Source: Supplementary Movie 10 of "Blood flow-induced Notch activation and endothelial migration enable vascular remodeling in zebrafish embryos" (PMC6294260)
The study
The authors image the trunk of living zebrafish embryos, where intersegmental vessels (ISVs) all begin as arterial and the network later contains both arteries and veins. They ask how the fate of each ISV is set, and study blood flow, Notch signalling and endothelial cell behaviour.

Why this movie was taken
To follow Notch activity in ISVs and venous sprouts during remodelling. The embryo is Tg(Tp1:d2GFP; fli1a:lifeactCherry); no experimental treatment is stated. Destabilised GFP (d2GFP, green) is driven by 12 Notch-responsive CSL elements and reports Notch signalling; lifeactCherry (magenta) marks all endothelial cells. Left panel: merge. Middle: d2GFP alone, inverted greyscale (darker is brighter signal). Right: lifeactCherry alone, inverted greyscale. Green arrows mark venous sprouts; red arrows mark an ISV; other coloured arrows may appear. The printed clock runs from 30 to 38 hpf (hours post fertilisation) over 52 frames; the exact frame interval and a scale are not given.

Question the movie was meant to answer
When and where does the Notch reporter change in these vessels, and how does each venous sprout behave in relation to the neighbouring ISV?

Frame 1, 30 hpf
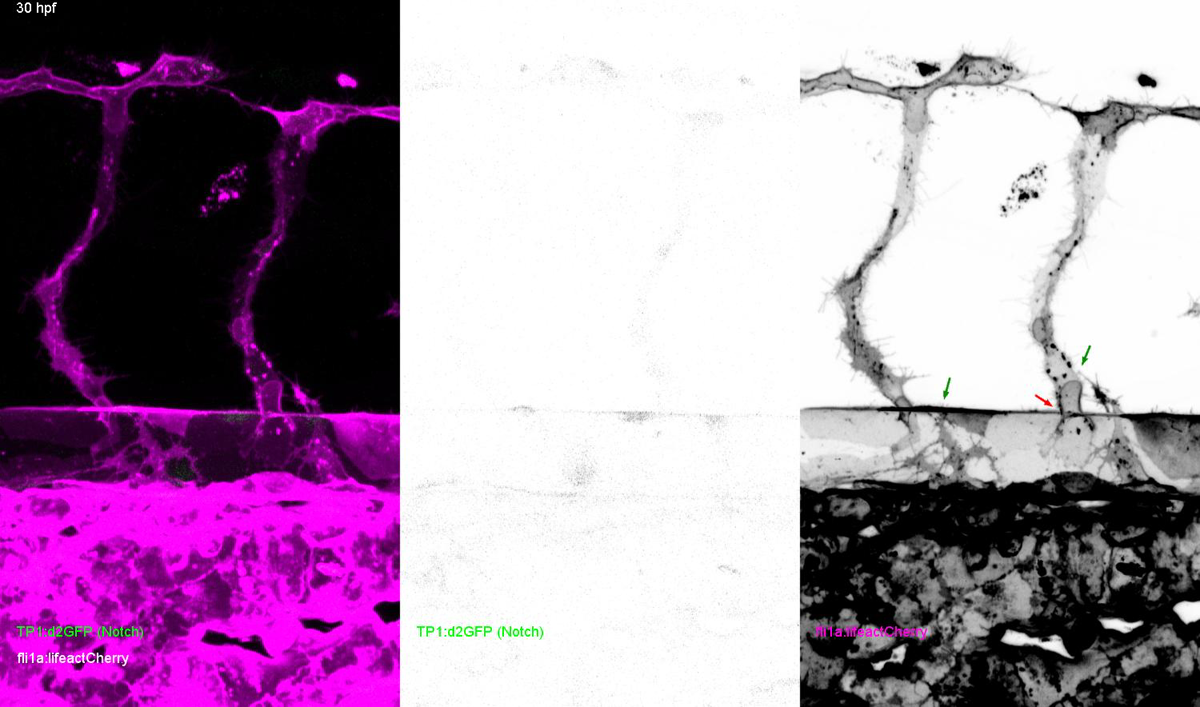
Two intersegmental vessels (ISVs) are still wired as arteries while the vein below sends sprouts toward them. Each ISV rises from the dorsal aorta, the pale band across the trunk, to the forming dorsal longitudinal vessel, where only a fine endothelial process bridges part of the gap between the two. Beneath the aorta lies the posterior cardinal vein region, saturated in lifeactCherry.

From other work, Vegfc–Flt4 signalling drives venous sprouts out of this vein. A sprout may connect to an ISV, which can then lose its aortic link and become a vein; other sprouts leave the ISV arterial and contribute lymphatic precursors [PMC6737902]. Notch supports arterial identity, and because d2GFP turns over within hours, the reporter can follow both rises and falls in signalling, with some lag.

At 30 hpf both venous sprouts are crossing the aorta's flank, their branched, actin-rich protrusions typical of migrating cells. The sprout by the left ISV is still at aortic level, while the other already extends above the aortic roof, its finest process reaching to, or almost to, the base of its ISV. Tp1 activity is weak: patches along the aortic roof, a faint trace in the right ISV, almost none in the left. One further Tp1-positive body fills a lifeactCherry-poor gap between the left sprout's processes, so it may be a non-endothelial cell that the sprout skirts rather than part of the aorta. Either Notch signalling is low in the ISVs or reporter has yet to accumulate. Flow and lumen connections cannot be judged from this frame.

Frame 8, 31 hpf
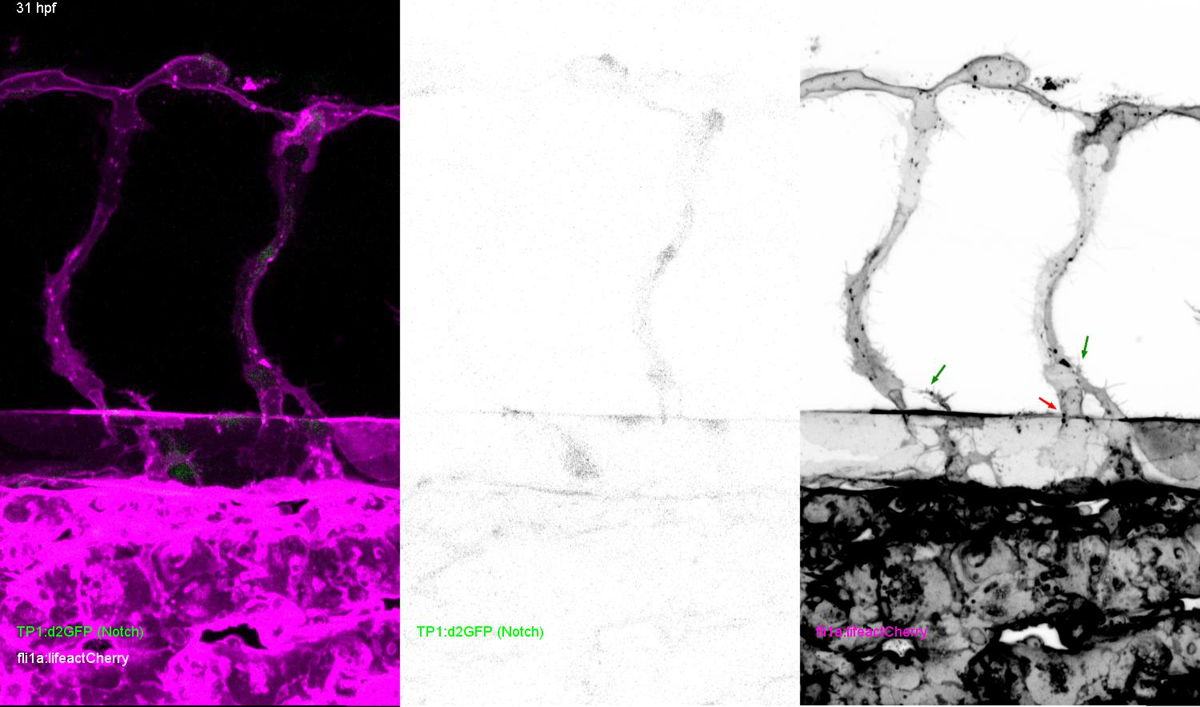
The right ISV is switching on Notch signalling while its left neighbour stays almost silent, so the two vessels diverge although both still root in the aorta. Tp1 reporter builds steadily in the right ISV, in patches from the base through the mid-shaft to the cell at the dorsal junction, suggesting that several of its cells are signalling. The trace at 30 hpf was therefore probably the start of this rise.

The right venous sprout has meanwhile closed onto its ISV just above the root, its cell body meeting the wall while a small gap remains between the two stalks; a lumen connection is not shown. The reporter rise and the tightening contact overlap in time, so their order cannot be read here. The mid-shaft and dorsal-junction cells lie far from the contact, however, so touch alone is unlikely to explain their signal. In other work, most reporter-positive future arteries activate Notch before a sprout connects [PMC6737902]. The left sprout has cleared the aortic roof and bent its filopodial tip toward the Notch-low ISV, still short of clear contact.

The Tp1-positive body among the left sprout's processes has also strengthened and lies mostly beside the stalk; whether it is endothelial stays uncertain. Dorsally, the bridge between the ISVs has thickened.

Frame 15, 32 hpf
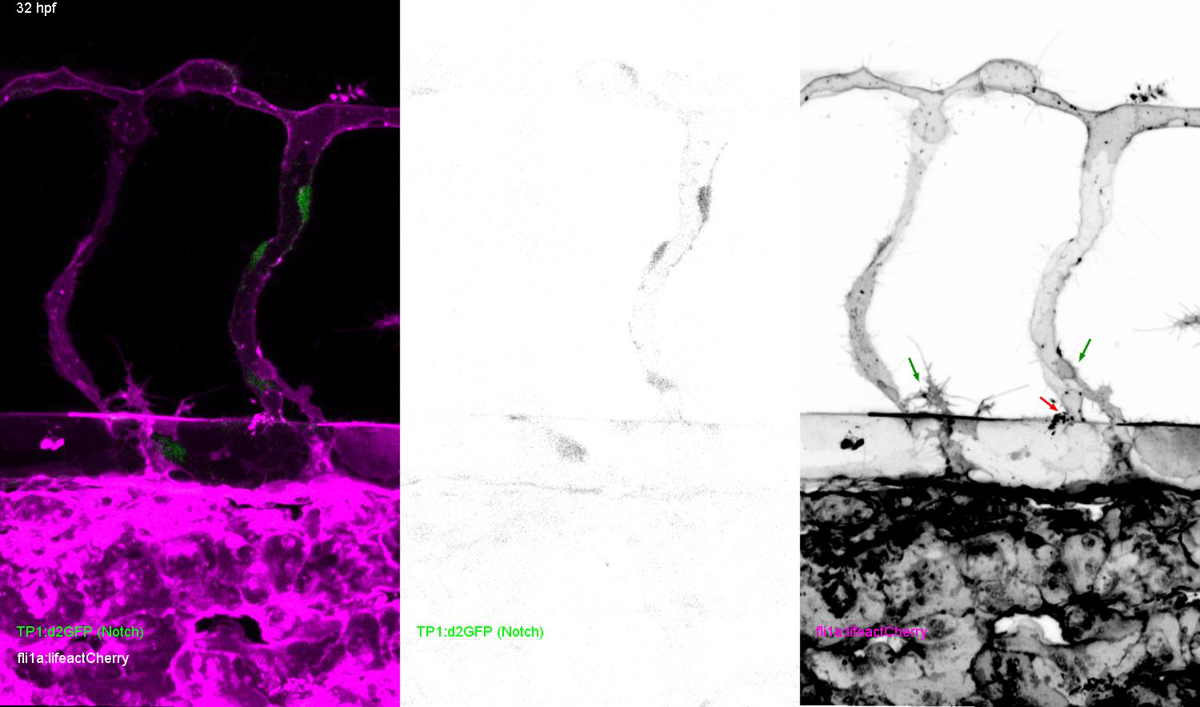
The right ISV has opened into a wider tube, its Notch signalling now stands out in individual cells, and a lumen appears to be forming where its venous sprout meets it. The dense cell mass at its dorsal junction gave way fairly abruptly to a smooth channel, consistent with lumen inflation, though flow itself is not visible. Within about half an hour, Tp1 reporter at that junction stretched into a streak along the shaft and faded as a stronger patch appeared in the upper shaft, with others at mid-shaft and near the base. The junction cell therefore probably slid ventrally, toward the aorta, as the vessel inflated, although a different cell switching on could look similar. Opening to flow could reinforce Notch, but the reporter rose first.

At the contact with the right sprout, speckled actin has given way to a smooth, sharply rimmed oval pocket, consistent with a lumen opening at the junction. In other work, most future arteries pass through such a lumenised link with a sprout before losing it [PMC6737902]. The ISV's aortic root persists. The left sprout has arched over to the base of the still Notch-low ISV and apparently touches it, while its tip keeps extending filopodia, so it is still exploring.

The Tp1-positive body at aortic level has risen with the condensing left sprout stalk and lies beside it, so it is probably not part of the sprout.

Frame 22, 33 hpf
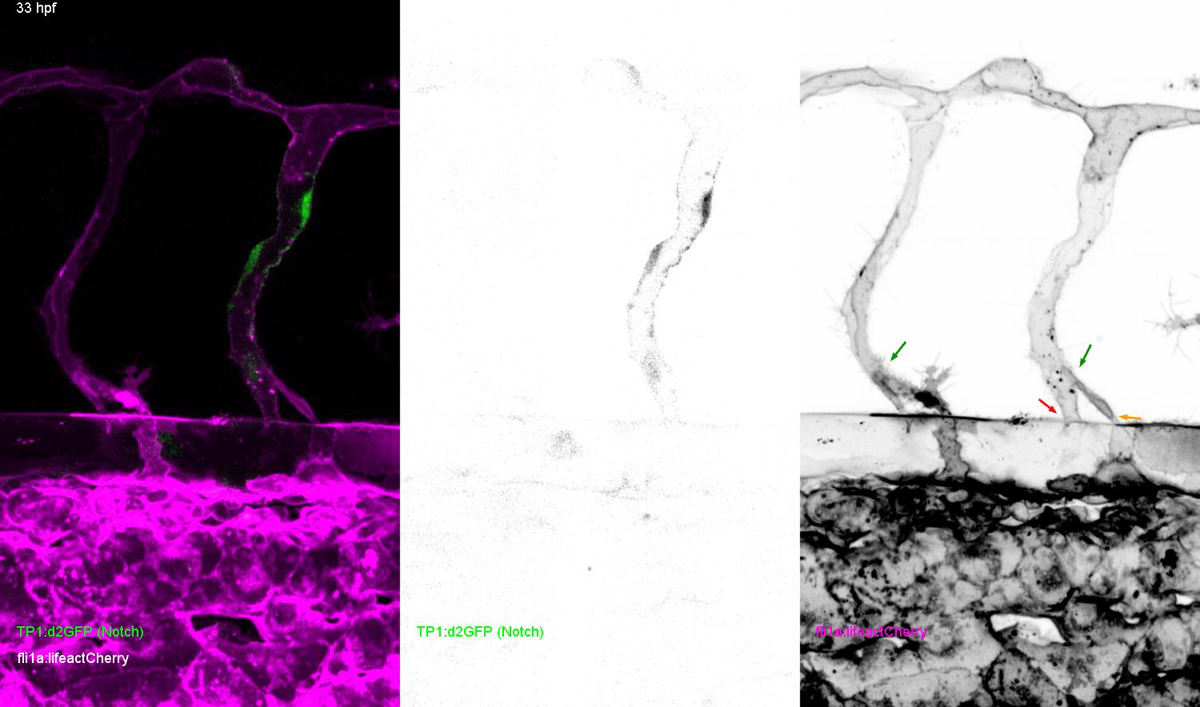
The two venous sprouts are diverging along with the Notch state of their ISVs. The left sprout has gone past touching: its cells now spread up the base of the Notch-silent ISV, with dense actin where the stalk bends into it. That vessel has become smoother and pale-centred, and its dense dorsal cell has thinned, consistent with a widening lumen. Its own base tapers to a fine strand at the aortic roof, and the foot below the roof has shrunk, so its arterial root may be weakening as the sprout is incorporated.

The right sprout has opened a lumen of its own. The pocket at its contact with the Notch-active ISV lengthens into a blunt-ended tube that extends down the sprout almost to the aortic roof. The ISV end then narrows, leaving the widest part of the tube near the roof, so the link to the ISV may already be closing. A continuous channel into the vein is not shown, and that ISV keeps its own aortic root.

Reporter rises in two right ISV cells, now elongated along the shaft, while the Tp1-positive body beside the left stalk dims. The upper ISV cell holds its position through this hour. Above it, an actin-rich, reporter-poor cell now occupies the shaft top, possibly entering from the dorsal vessel.

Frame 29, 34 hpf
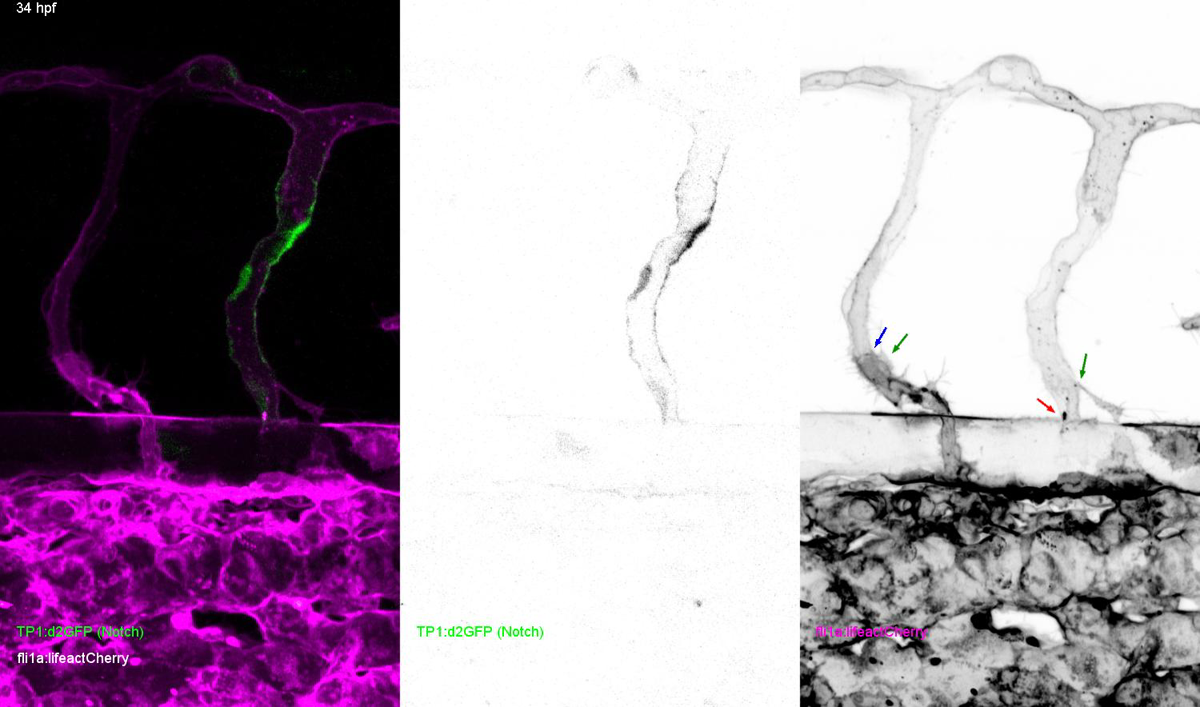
The Notch-active cells of the right ISV are moving toward the aorta. The upper, middle and basal Tp1-positive cells all shift ventrally while the aortic roof and dorsal junction stay put, and the reporter-poor cell at the shaft top extends down behind them. In other work, cells of future arteries tend to polarise and move ventrally, and high Notch activity promotes this [PMC6737902]; flow, which could also guide them, is not visible here. The aortic root persists, with a dense actin focus.

The right sprout is losing its hold on this ISV. Its lumen collapses within about half an hour, its contact thins to a thread and its bulk settles near the aortic roof, suggesting that it is detaching. The ventrally moving ISV cells may resist or displace it, but this is correlation only.

The left sprout's dense mass has opened into actin-rich borders around pale spaces, consistent with early lumen formation, and its cells extend along the base of the still Notch-silent ISV. That ISV's former root has been reduced to a pointed spur that ends at or just short of the aortic roof, while its foot inside the aortic outline fades. This suggests that the arterial link is being lost, though the dense roof could hide a remnant.

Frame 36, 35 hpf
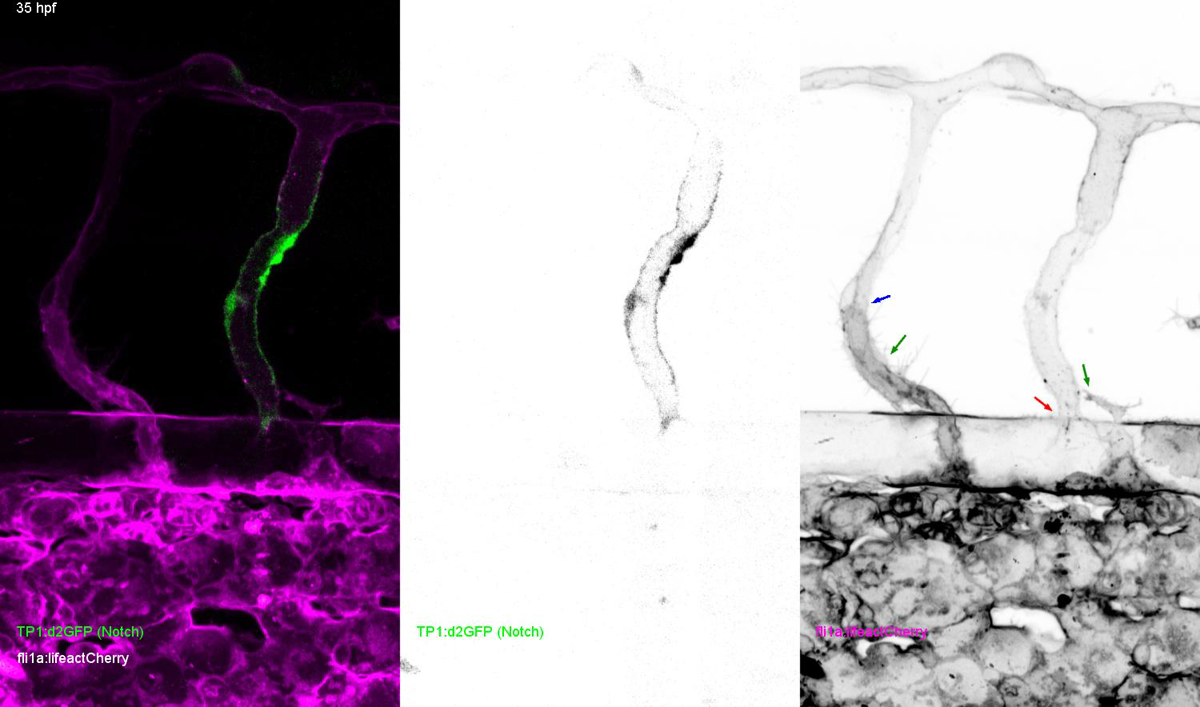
Venous cells are climbing into the left ISV, while Notch-active cells keep pushing toward the aorta in the right one. On the left, the lifeactCherry-dense front moves dorsally from the bend into the lower shaft, and the sprout's actin clumps smooth into two walls around a pale channel reaching toward the vein. This suggests a lumenised venous inlet. The old aortic root is now only a short spur above the roof and the vessel stays Tp1-silent, so it is probably becoming venous, though overlap with the aorta could hide a remnant.

In the right ISV, the upper and middle Tp1-positive cells shift further ventrally; the upper has covered about a fifth of the shaft since 33 hpf. Reporter now concentrates in a foot at the aortic roof where the actin focus was. Notch-active cells therefore occupy the root, which may stabilise the arterial connection. The right sprout's thread thins until its tip seems separated from the ISV, leaving its body above the aortic roof. This supports detachment, although the tip still flickers back close to the wall and a fine filament could persist unseen. The Tp1-positive body beside the left stalk has almost faded out.

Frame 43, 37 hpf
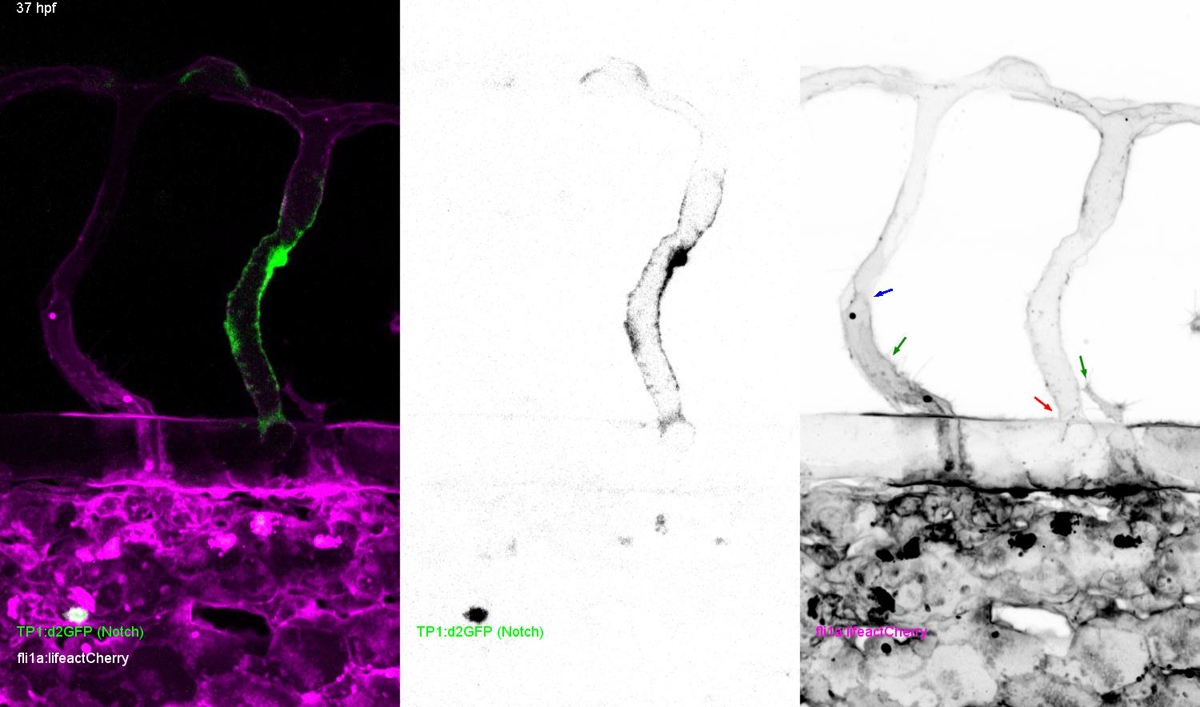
The right ISV is consolidating its arterial inlet while the left one refines its venous inlet. At the right root, the Tp1-positive foot broadens and a round, thin-rimmed outline opens where it meets the aorta and persists, probably the mouth of the vessel widening as its Notch-active cells anchor in the aortic wall. The middle Tp1-positive cell spreads further ventrally, but the upper one shortens into a compact body at the bend, so ventral movement is now uneven; rounding before division is one possible cause, though no division is seen.

On the left, the venous stalk crossing the aorta straightens into two parallel walls, supporting a lumen, while its lifeactCherry-dense front barely advances. The ISV remains Tp1-silent, whereas reporter strengthens in the dorsal vessel's bulge.

The right sprout keeps its venous base and re-extends a tip beside its ISV. It has lost its firm hold but still probes, without visibly incorporating.

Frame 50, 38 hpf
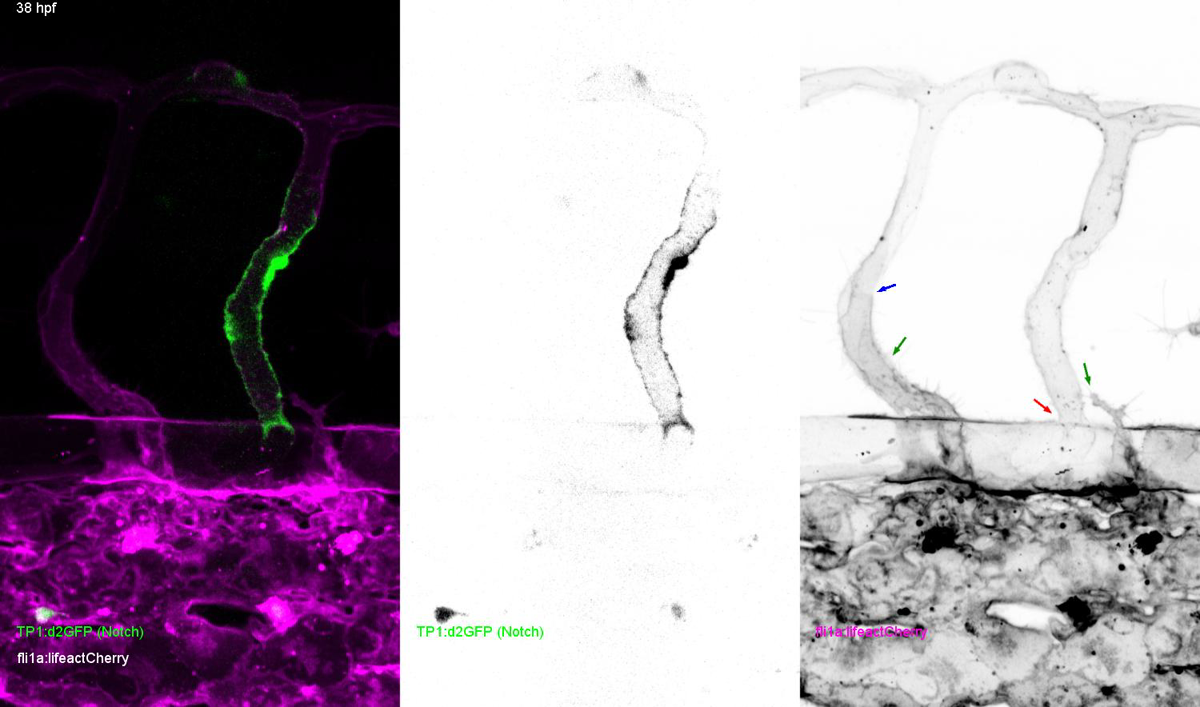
The two vessels are settling into opposite identities, as the left ISV keeps its venous inlet and the right ISV its Notch-active arterial mouth. On the left, the venous stalk crossing the aorta stays a double-walled tube of nearly constant width, so the inlet is being maintained more than enlarged. An actin-rich clump moves up its wall from the venous end, and lifeactCherry signal spreads beside the stalk's base; both probably reflect venous cells still rearranging there. The venous cell front stays put in the ISV and the vessel remains Tp1-silent. Transient lifeactCherry-positive bodies inside the aorta, both ISVs and the left stalk suggest perfusion, though not its direction.

At the right root, Tp1 reporter strengthens and forks along the aortic opening, consistent with Notch-active cells lining the mouth. The upper and middle cells hold their places along the shaft, so ventral movement has paused. The upper one keeps a rounded body with a ventral extension and does not divide, so my division suggestion gains no support.

The right sprout reaches toward this ISV with a thin process, then ends in a blunt tip separated by a small gap while its stalk narrows. It still probes without incorporating; its later fate is unknown. Reporter in the dorsal bulge stays near its 37 hpf level.

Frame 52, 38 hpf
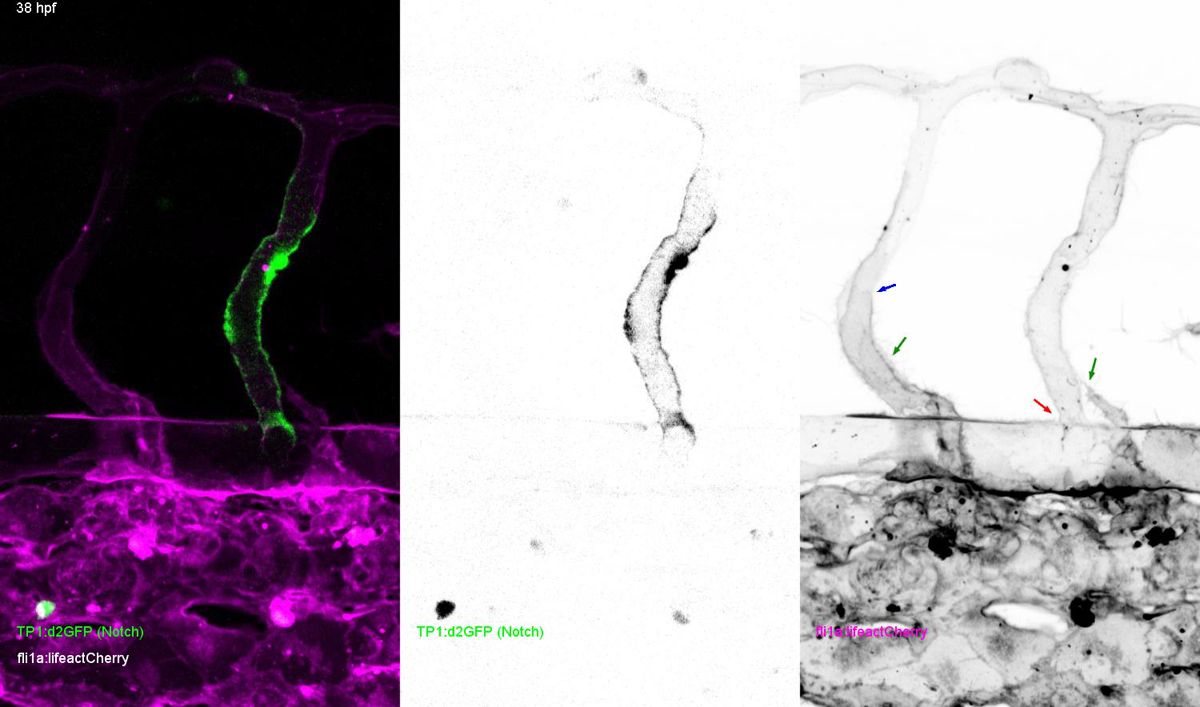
The remodelled network holds its pattern over this last short interval: a Notch-active ISV rooted in the aorta beside a Notch-silent one joined to a venous inlet. In the right ISV, the Tp1 reporter that forked along the aortic opening now outlines a more rounded mouth below the aortic roof, consistent with Notch-active cells lining its rim. The middle and upper Tp1-positive cells still hold position, so the pause in ventral migration continues. The left ISV stays Tp1-silent, and its double-walled venous stalk persists.

The right sprout is still remodelling. It loses its side branches and draws out into an elongated process lying almost against the ISV, while its base spreads into a triangle on the aortic floor and its stalk pinches at the roof. It remains tethered to the vein and close to the ISV, without visible incorporation.

Reporter rose in the right ISV before a lumen opened at the sprout contact and well before the sprout let go. Early Notch signalling may therefore favour keeping the arterial link, but this untreated movie cannot establish cause.

